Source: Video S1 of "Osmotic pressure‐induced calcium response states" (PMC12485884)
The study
The authors abruptly change the osmotic pressure around cultured HEK293T cells (a human embryonic kidney line), using hypertonic, isotonic or hypotonic solutions, and record intracellular calcium to learn how cells sense and respond to acute osmotic change.

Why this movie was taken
It is an example recording from the basic description of the response to hypotonic solution (below 300 mOsm/kg; standard medium is about 370). The exact osmolarity is not stated for this movie; the cells appear to be unmodified and without inhibitor. Cells were grown overnight on fibronectin in a 48-well plate and loaded with the calcium dye Cal-520 (grey, brighter when calcium rises). Single panel, epifluorescence. The printed clock runs from 0 to 20 sec over 41 frames, so about 0.5 s apart; whether 0 sec is the moment of solution addition is not stated. The white scale bar is unlabelled; it is probably 200 µm, as in the matching figure.

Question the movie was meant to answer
Does intracellular calcium change in these cells under hypotonic solution, and if so, where, when and in what pattern?

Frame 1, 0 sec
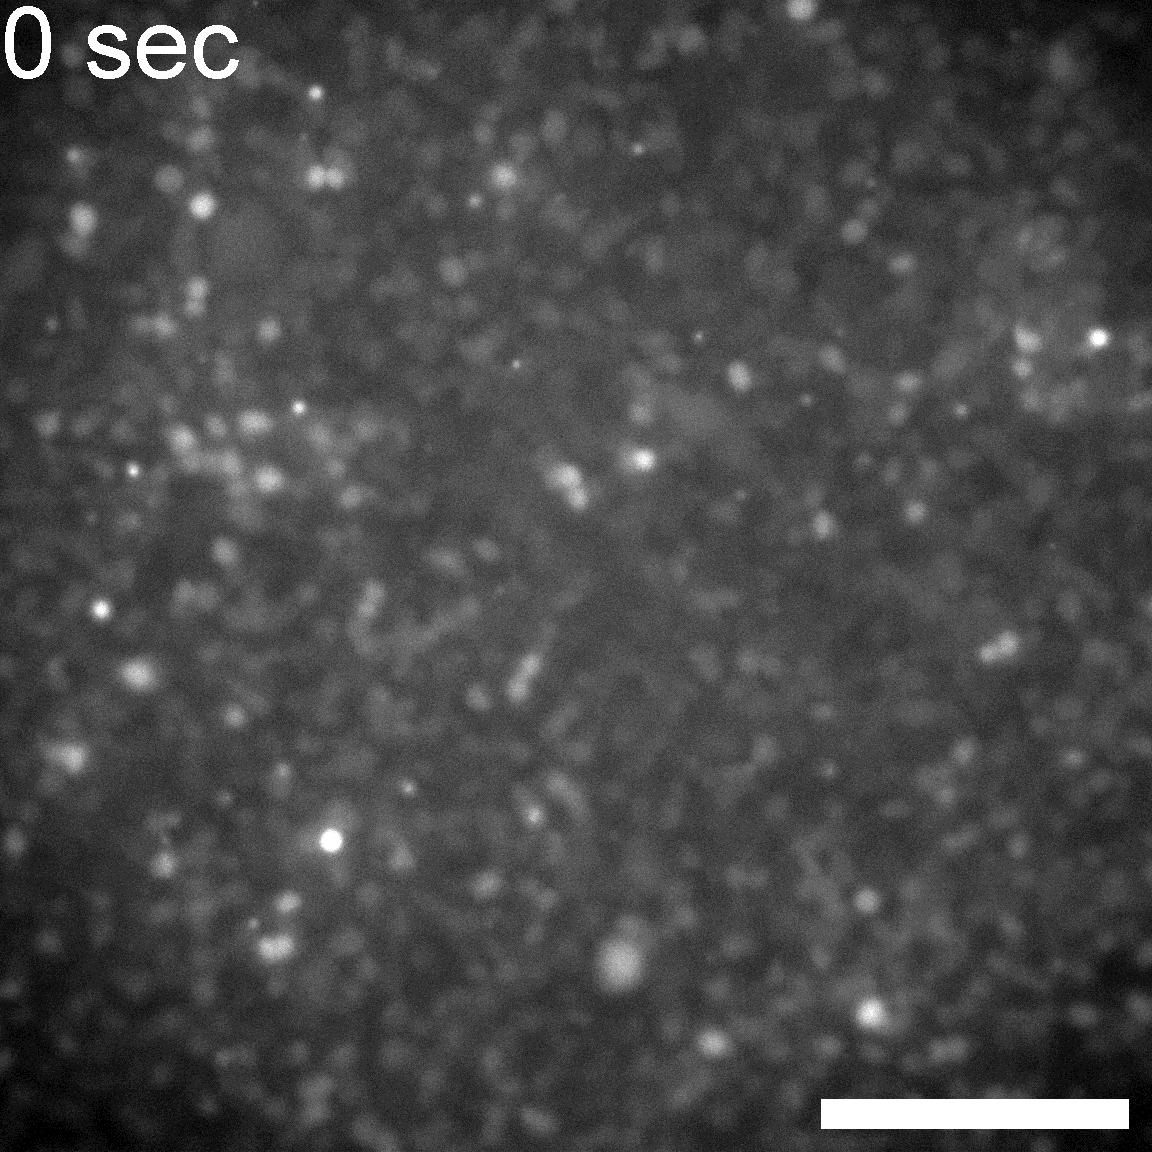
The HEK293T cells form a dense, nearly confluent sheet on fibronectin, probably many hundreds across the field if the bar is 200 µm. Each cell normally holds cytosolic calcium near 100 nM, roughly ten-thousandfold below the medium, by pumping it out across the plasma membrane and into the endoplasmic reticulum. That steep gradient lets a brief channel opening, or release from the store, act as a fast signal. Dilute medium drives water into cells within seconds, swelling them and stretching membrane and cortex. In other cells this can open mechanosensitive or TRP-type channels, or release ATP that triggers IP3-dependent store release in neighbours. The experiment asks whether swelling raises calcium here, and whether cells respond singly, together or as a spreading wave.

At this moment most of the sheet appears to be at rest: Cal-520 is dim and fairly even from cell to cell, with no active patch or front. A scattered minority is brighter. Some are probably rounded, dividing or dye-rich cells, and the compact, intense spots may be dying cells or debris; a few could already have raised calcium. Because Cal-520 brightness also depends on loading and cell thickness, one frame cannot separate these, nor show whether the hypotonic solution has arrived.

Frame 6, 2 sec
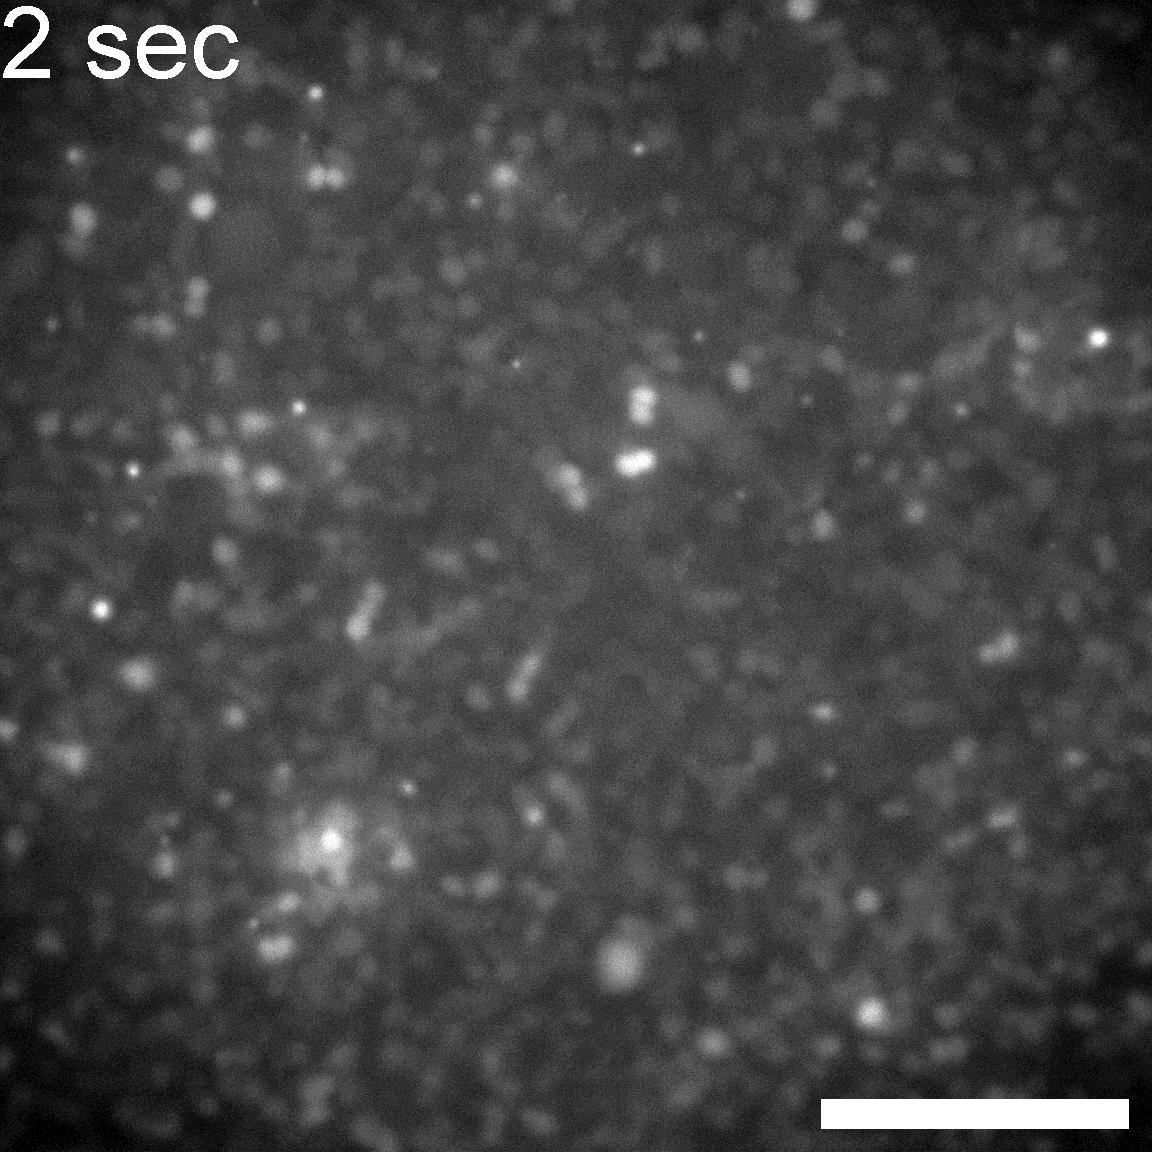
Calcium signalling has begun locally: a cluster of cells around one very bright, compact body raises cytosolic calcium together, while most of the sheet stays at rest. Cal-520 rises faintly beside that body at about 1 sec, then extends over several neighbouring cells by 2 sec, reaching roughly 40 µm from it if the bar is 200 µm. The body itself loses signal over the same two seconds, although its brightest part is at the display ceiling and its true level is hidden. Extra glow from it is therefore an unlikely explanation for the brightening around it. Outward recruitment within about a second suggests a diffusing messenger; the body may be a damaged cell leaking dye and ATP, which could trigger IP3-dependent store release nearby, though the frames cannot identify the signal. In hypotonically shocked lung epithelial cells, single fragile cells do burst and release ATP this way [PMC8307140].

Elsewhere, two adjacent cell pairs near the centre and an elongated cell brighten independently, while a few initially bright cells dim. Some of the earlier bright minority were therefore probably in calcium transients already. Such scattered activity could be spontaneous; a sheet-wide response to swelling is not yet evident.

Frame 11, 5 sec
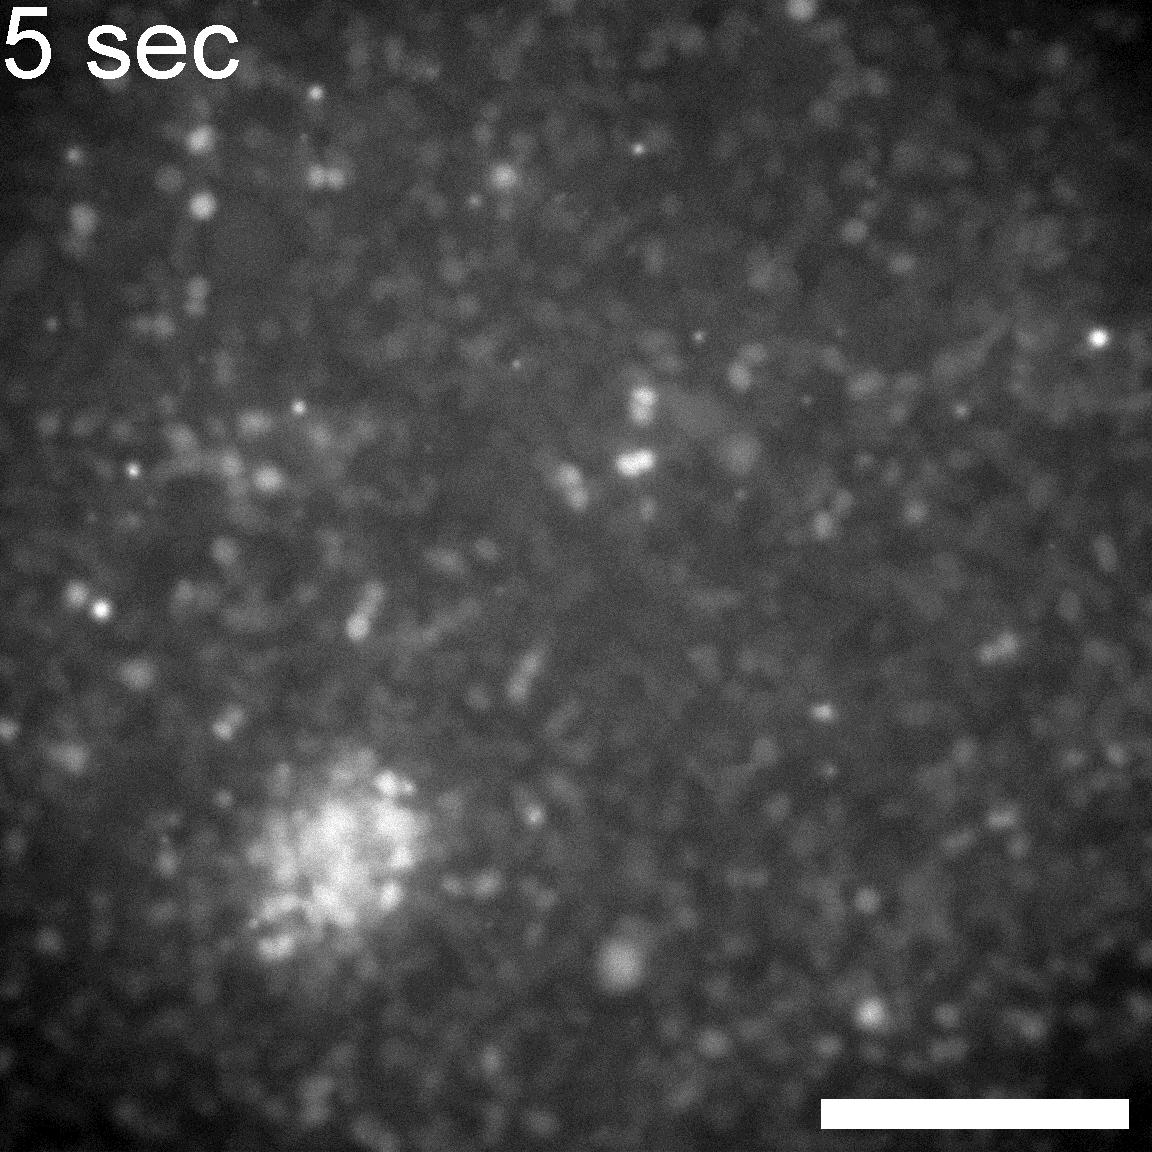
The local response has become a multicellular calcium patch, as cells in a rough ring around the first responders join and the interior cells stay high. Cal-520 now marks a patch about 120-140 µm across (if the bar is 200 µm). The edge has moved outward at about 15 µm/s on average since 2 sec and is still advancing at roughly 10 µm/s at the end, while cells already inside keep brightening. This near-radial, slowing spread fits a diffusing signal that weakens with distance, probably extracellular ATP acting through IP3. Gap-junction relay remains possible, since HEK293 cells carry endogenous connexins 43 and 45 [PMC11346430].

The central bright body fades until it no longer stands out, while most similar bodies elsewhere dim far less. It may have lost dye through a ruptured membrane, which would favour the leaking-cell idea, or it may have had its own calcium transient. Leaked dye alone would not outline individual cells as here.

A few isolated cells brighten elsewhere, but most of the sheet stays at rest, so if the dilute medium is already present, swelling is not raising calcium uniformly.

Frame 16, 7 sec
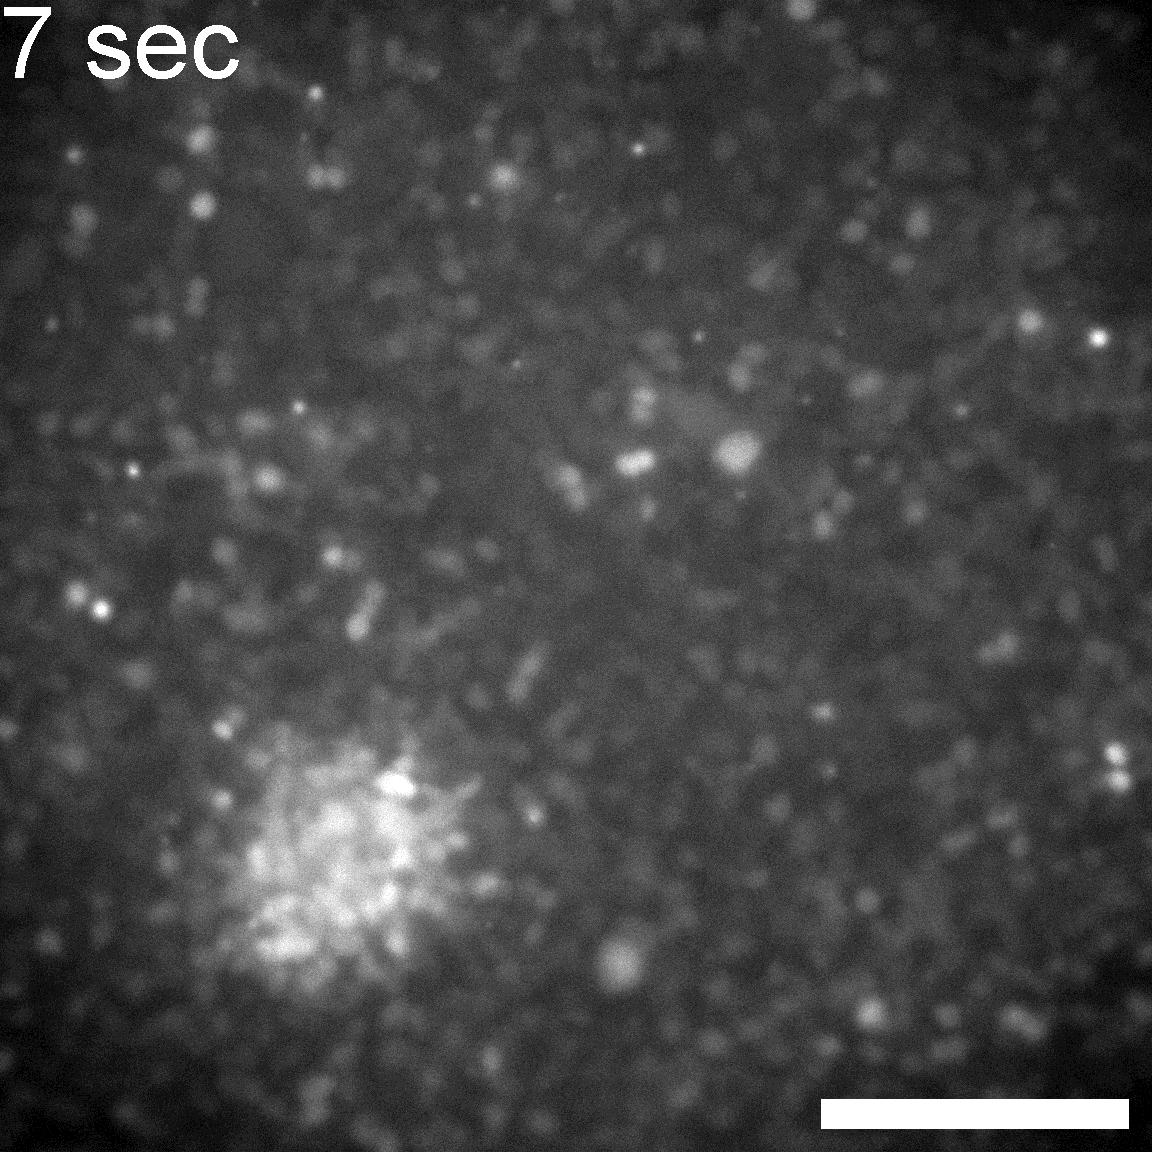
The calcium patch is still recruiting cells: Cal-520 rises in margin cells on nearly all sides, including elongated ones pointing outward, widening the patch to about 160-170 µm if the bar is 200 µm. The edge now advances at roughly 10 µm/s, slower than the initial burst, as expected if a diffusing messenger, probably ATP, is diluting outward. A similar speed, about 9 µm/s, is known for the outer, ATP-diffusion part of astrocyte calcium waves, and HEK293 cells respond to ATP with calcium rises through P2Y receptors [PMC5640625]. Relay or added release by responding cells could also sustain the spread here.

Most interior cells stay high, though some early responders look slightly dimmer, perhaps as pumps begin to clear calcium. One margin cell becomes the brightest, so response strength does not simply follow distance.

Far from the patch, single cells rise while others fade. Near the centre, a large cell brightens over about 1.5 s; at the far edge, two neighbours switch on one after the other, without spreading further. These look like separate transients, spontaneous or swelling-triggered, while most of the sheet stays at rest.

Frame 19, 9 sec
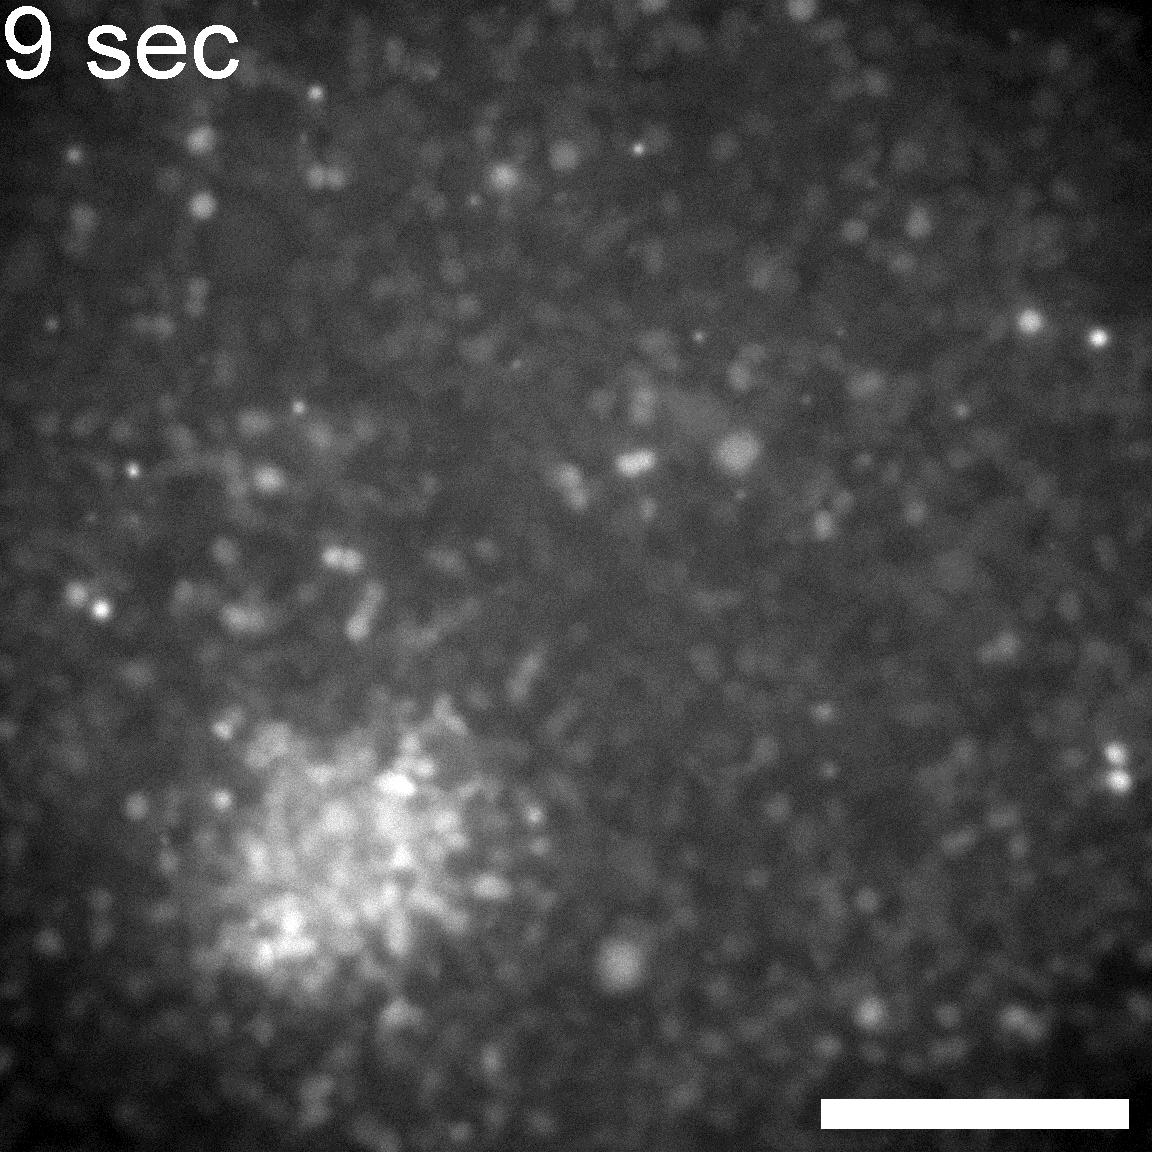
The calcium patch is still spreading, but its edge is breaking up into single responders, as expected if a diluting messenger is nearing threshold and only the more sensitive cells respond. Cal-520 rises in a forked cell and a separate cell beyond opposite margins, both roughly 110 µm from the centre (if the bar is 200 µm), while dimmer cells lie between them and the patch. A rounder cell farther out also brightens, though it could be firing independently. Patchy receptor levels or gap-junction coupling could produce the same ragged edge.

Inside, several early responders dim modestly while cells nearer the margin keep brightening, so the strongest response is shifting outward. Pumps are probably starting to return calcium to the store and the medium, but central cells remain well above rest.

Elsewhere, a cell beside an already bright partner rises to match it over about 1.5 s, suggesting local coupling or a shared trigger. Another isolated cell switches on far away, and the large central cell fades. The sheet still shows no uniform rise.

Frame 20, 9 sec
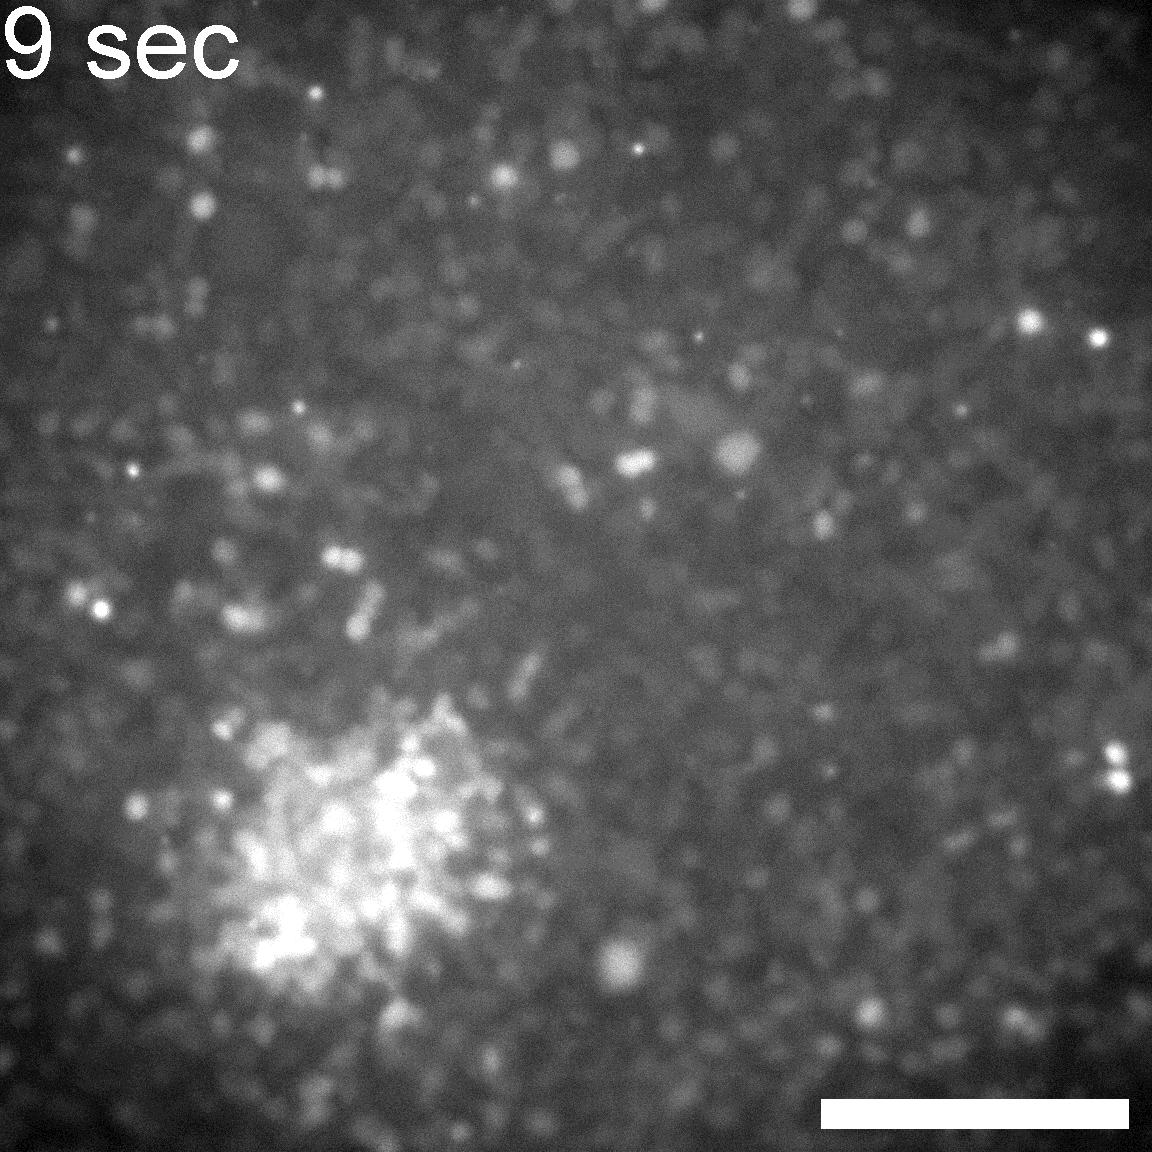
The calcium patch keeps roughly the same outline over this half second, while recruitment continues in single cells at and beyond its edge. The clearest new responder is a round cell on the patch's outer flank, about 130 µm from the centre if the bar is 200 µm: Cal-520 in it rises to nearly match a nearer neighbour that was brighter just before, while dimmer cells lie between. A few margin cells near the forked responder probably gain calcium too. This fits a weakening messenger, probably ATP, tripping only sensitive cells, although the distant cell could be firing independently.

The rest of the sheet also looks brighter, but cells and the dim areas between them step up together within one frame, so this is more likely a change in illumination, stray light or display than a synchronous calcium rise. The patch gains by about the same factor, 1.2, as bright cells far away, so its apparent surge is not a new calcium response. Whether early responders are still clearing calcium cannot be judged from this single step.

